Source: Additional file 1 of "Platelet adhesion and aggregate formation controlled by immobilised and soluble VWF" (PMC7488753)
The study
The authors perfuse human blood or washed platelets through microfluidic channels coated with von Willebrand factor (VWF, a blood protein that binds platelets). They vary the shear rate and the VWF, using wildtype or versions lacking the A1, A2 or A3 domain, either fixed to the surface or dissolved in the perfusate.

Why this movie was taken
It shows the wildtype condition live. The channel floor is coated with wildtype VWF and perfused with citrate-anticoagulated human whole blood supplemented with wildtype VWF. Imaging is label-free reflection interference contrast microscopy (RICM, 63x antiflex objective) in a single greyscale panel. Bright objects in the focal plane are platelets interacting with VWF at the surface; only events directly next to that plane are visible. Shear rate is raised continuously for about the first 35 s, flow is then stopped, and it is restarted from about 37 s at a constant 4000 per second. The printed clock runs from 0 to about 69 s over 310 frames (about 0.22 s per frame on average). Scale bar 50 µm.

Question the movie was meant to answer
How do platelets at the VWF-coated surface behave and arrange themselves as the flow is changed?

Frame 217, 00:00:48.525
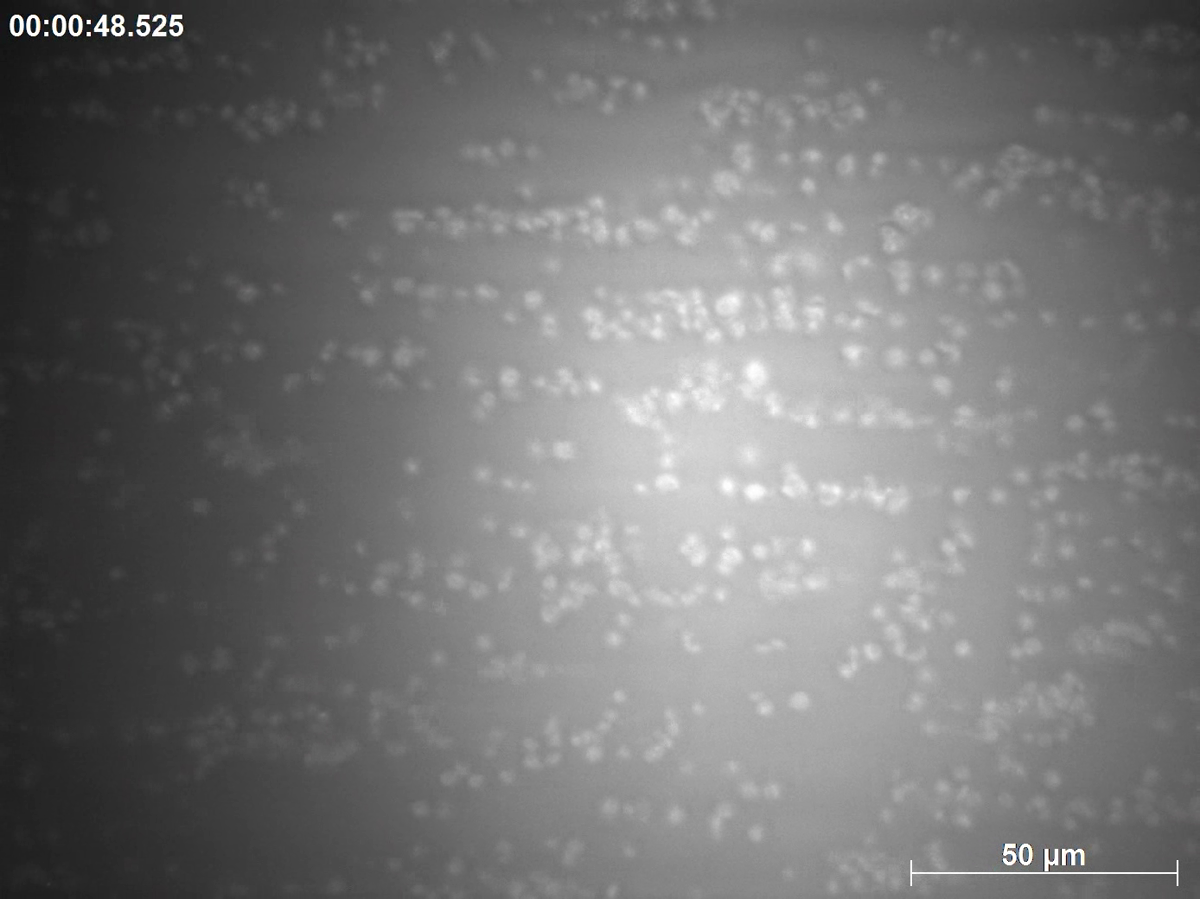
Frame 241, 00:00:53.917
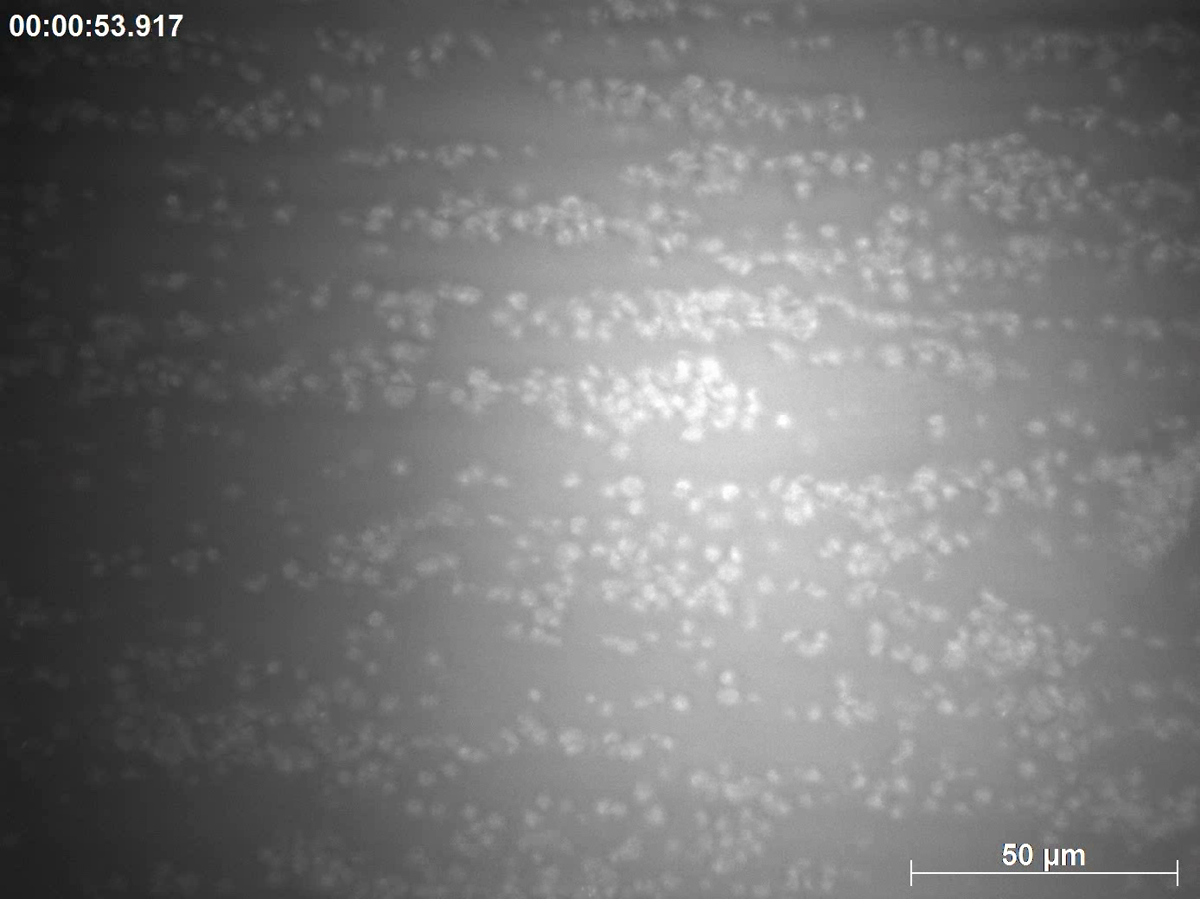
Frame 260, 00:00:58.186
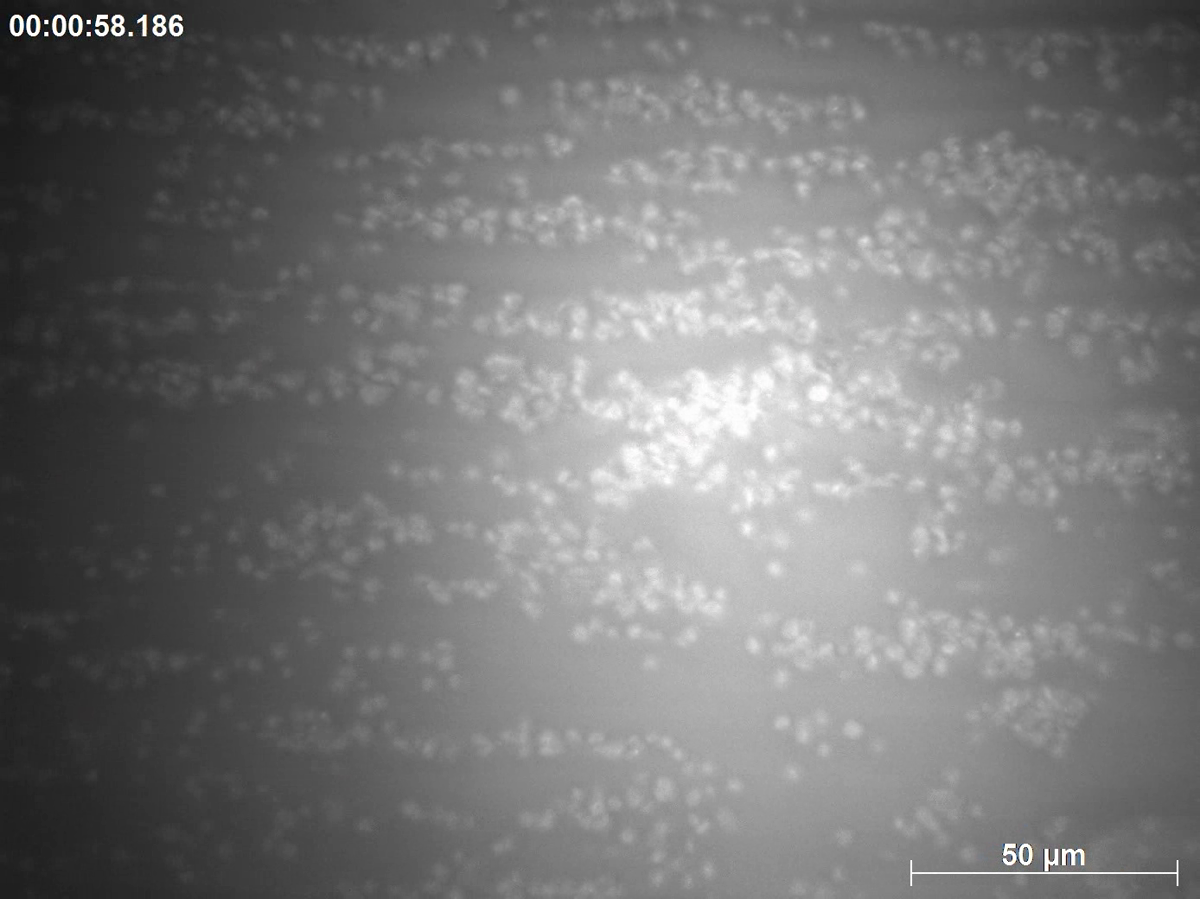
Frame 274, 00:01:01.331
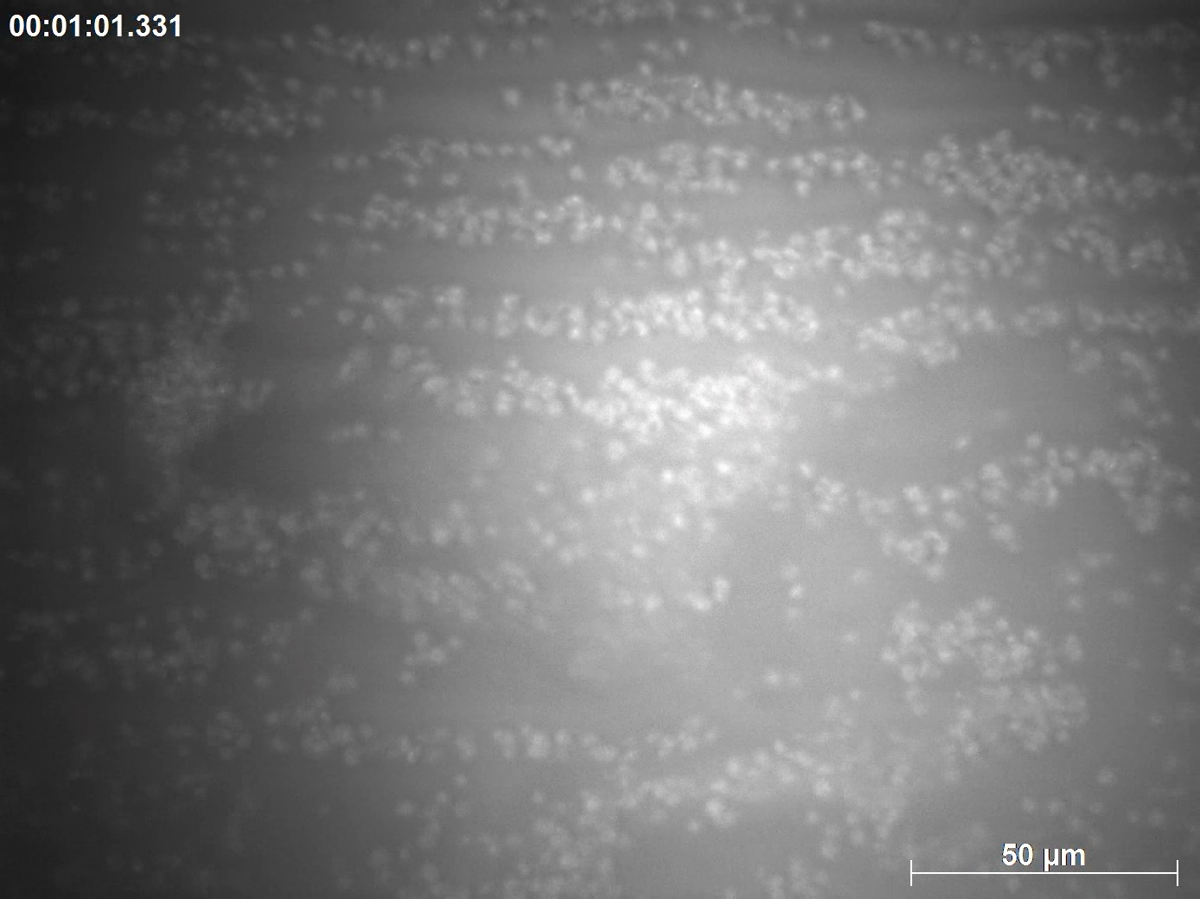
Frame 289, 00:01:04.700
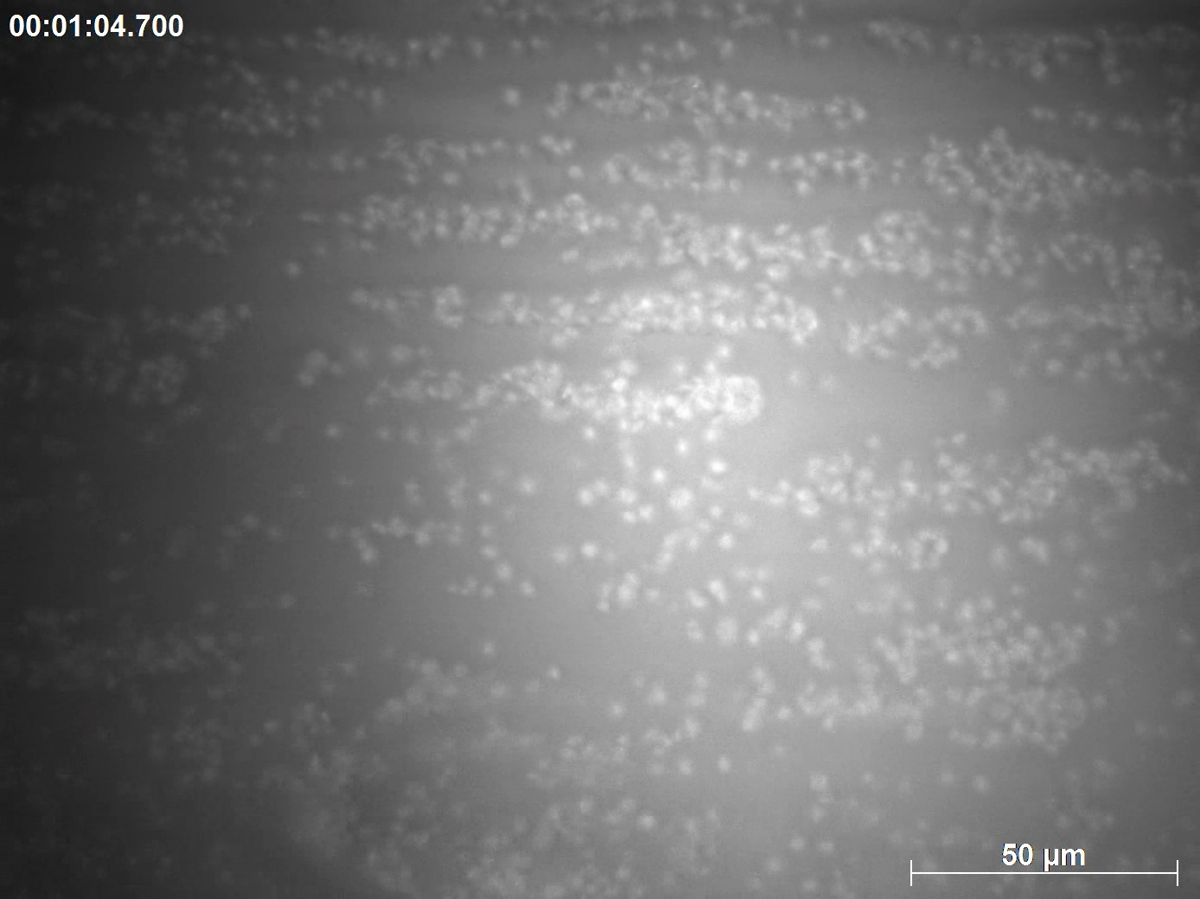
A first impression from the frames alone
Ring-like rosettes are among the most position-stable structures in the rebuilt array. Seen: after the restart, compact rounded assemblies with a bright rim and a darker centre appear, roughly 7–9 µm across. One in an upper-flank row stays almost fixed from about 45.6 to 51.4 s. One caps the upstream end of the central band from about 1:03.4 and holds to the end within about a micrometre; another on the lower flank also persists through nearby stripping. Loose sheets and rows around them slide, merge or vanish. The notes do not describe this form. Inference: they could be platelets arranged around a red cell or leukocyte, a folded string end, or a domed aggregate whose centre stands away from the floor. A ring of contacts would spread load over many VWF links, so rosettes may act as anchors.

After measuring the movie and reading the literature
A few platelet rings form; anchoring not shown
In blood flowing over a VWF-coated floor, three small ring- or horseshoe-shaped platelet clusters were seen in one movie; one held its place to the end, one partly, one drifted and dissolved, and ring-like sites in general stayed put no better than ordinary clusters of the same density.

What could not be tested comes first: there is one movie, one unlabelled channel and three examples, so neither the composition nor the function of the rings can be settled.

Platelets rebuilding on a VWF floor after a flow stop do form three ring or horseshoe clusters. The clearest caps the upstream end of the central band. It emerges from lobes at about 60 s, becomes an isolated 7 x 9 µm body with a near-continuous bright rim, and stays within ±0.4 µm of its place to the end. Its middle remains brighter than floor: a dimple in the RICM signal, not a demonstrated ring of contacts. A lower horseshoe at about 58-67 s is opening by the end. An upper ring closes at about 46.5 s, drifts 2.3 µm downstream and is gone at about 51 s. Stability to the end holds in 1 of 3. Saturation and duplicated frames do not explain them.

The proposed biology, rings as anchors, is not supported. Ring-score sites were no more persistent than matched patches (difference about -0.02), and ring score was unrelated to persistence (Spearman 0.003). Against this, the highest score bin leaned slightly towards more persistence, an unmatched tracking test favoured ring-score sites (0.35 and 0.42 against 0.25 and 0.34), and the detector is diluted by gaps between packed platelets. Static and rolling controls overlap, so a modest advantage of true rosettes remains possible.

The order of events argues against a causal ring in one case. The upstream spot of the lower horseshoe was fixed to 0.4 µm from about 55 s, before ring score rose at about 58 s. In the central band the upstream edge was in place by about 53 s and static traces run through the whole band, but ring score there was already intermittently high, so the order is unsettled. The upper ring was never fixed. Non-ring neighbours kept their pattern as well as the central ring did.

Tethered platelets, a VWF string end, or a trapped red cell or leukocyte are all untested causes. The source paper describes rolling platelets, strings, rolling aggregates and tethered nucleation centres, not rings, although Fig. 4c shows two of the sites. U-shaped platelet-catching strings in PMC7596481 are the nearest form found elsewhere. What is left is a description of three rings, of low interest.

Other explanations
A. Rings are load-spreading anchors (first reader), about 12%: for, the central ring is very fixed and the top score bin leans its way; against, no class effect, non-ring neighbours as fixed, lower spot fixed before its ring, upper ring dissolves. Not excluded for the central ring alone.
B. A red cell or leukocyte in or under the central ring, about 15%: for, 7 x 9 µm, sharp edge, smooth rim after 291; stressed erythrocytes adhere to VWF (PMC6053440). Against, it emerges gradually from lobes. No label decides.
C. Chance packing with no distinct structure, about 15% for the named rings and probably most detector hits. Jittered patterns gave 1-3 hits against 22-59 real above 1.2, but rendering the real positions as round blobs also gave only 1-5, so this null does not show an excess of rosettes.
D. Focus, interference or codec, about 8%: a one-frame dimming at 290 (mean 128.6 to 124.1, then 128.8) leaves sharpness of a reference row nearly unchanged (2.34, 2.28, 2.45) and the ring exists before and after it; saturation at most 1%. An interference origin of the dark middle cannot be excluded.

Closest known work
Nearest opened: PMC7488753 (source; same movie): tethered platelets as nucleation centres and multivalent binding; no rings. PMC7596481 (opened passages): U-shaped platelet-catching strings at chamber corners, presumed VWF; similar curved form, different place and geometry, no ring or stability test in the passages read. PMC6053440 (opened passages; same laboratory): stressed erythrocytes adhere to VWF in RICM at 2 dyne/cm²; bears on rival B only. PMC12687593 (opened by keyword; only the reference list matched): abstract reports simulated reversible aggregates that lift off. Other hits read as abstracts only. Left as new: only the description of three 7-9 µm ring or horseshoe forms (the central one measured at 7 x 9 µm), without a shown function.

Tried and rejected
First ring-versus-jitter null was mis-scaled and discarded; a detector run gave no output and was rewritten at half resolution. The second jitter null is not used as evidence, because rendered real positions also lose the rings. Rim-peak counts were unstable (2-6). Drift-tolerant tracking, unmatched, went mildly against my reading: ring-score sites stayed within 1.5 µm in 0.35 and 0.42, all patches in 0.25 and 0.34; the zero displacement of the central ring there is limited by 0.37 µm steps. I withdrew the general claim that pinning precedes ring formation: it is measured in 1 of 3.

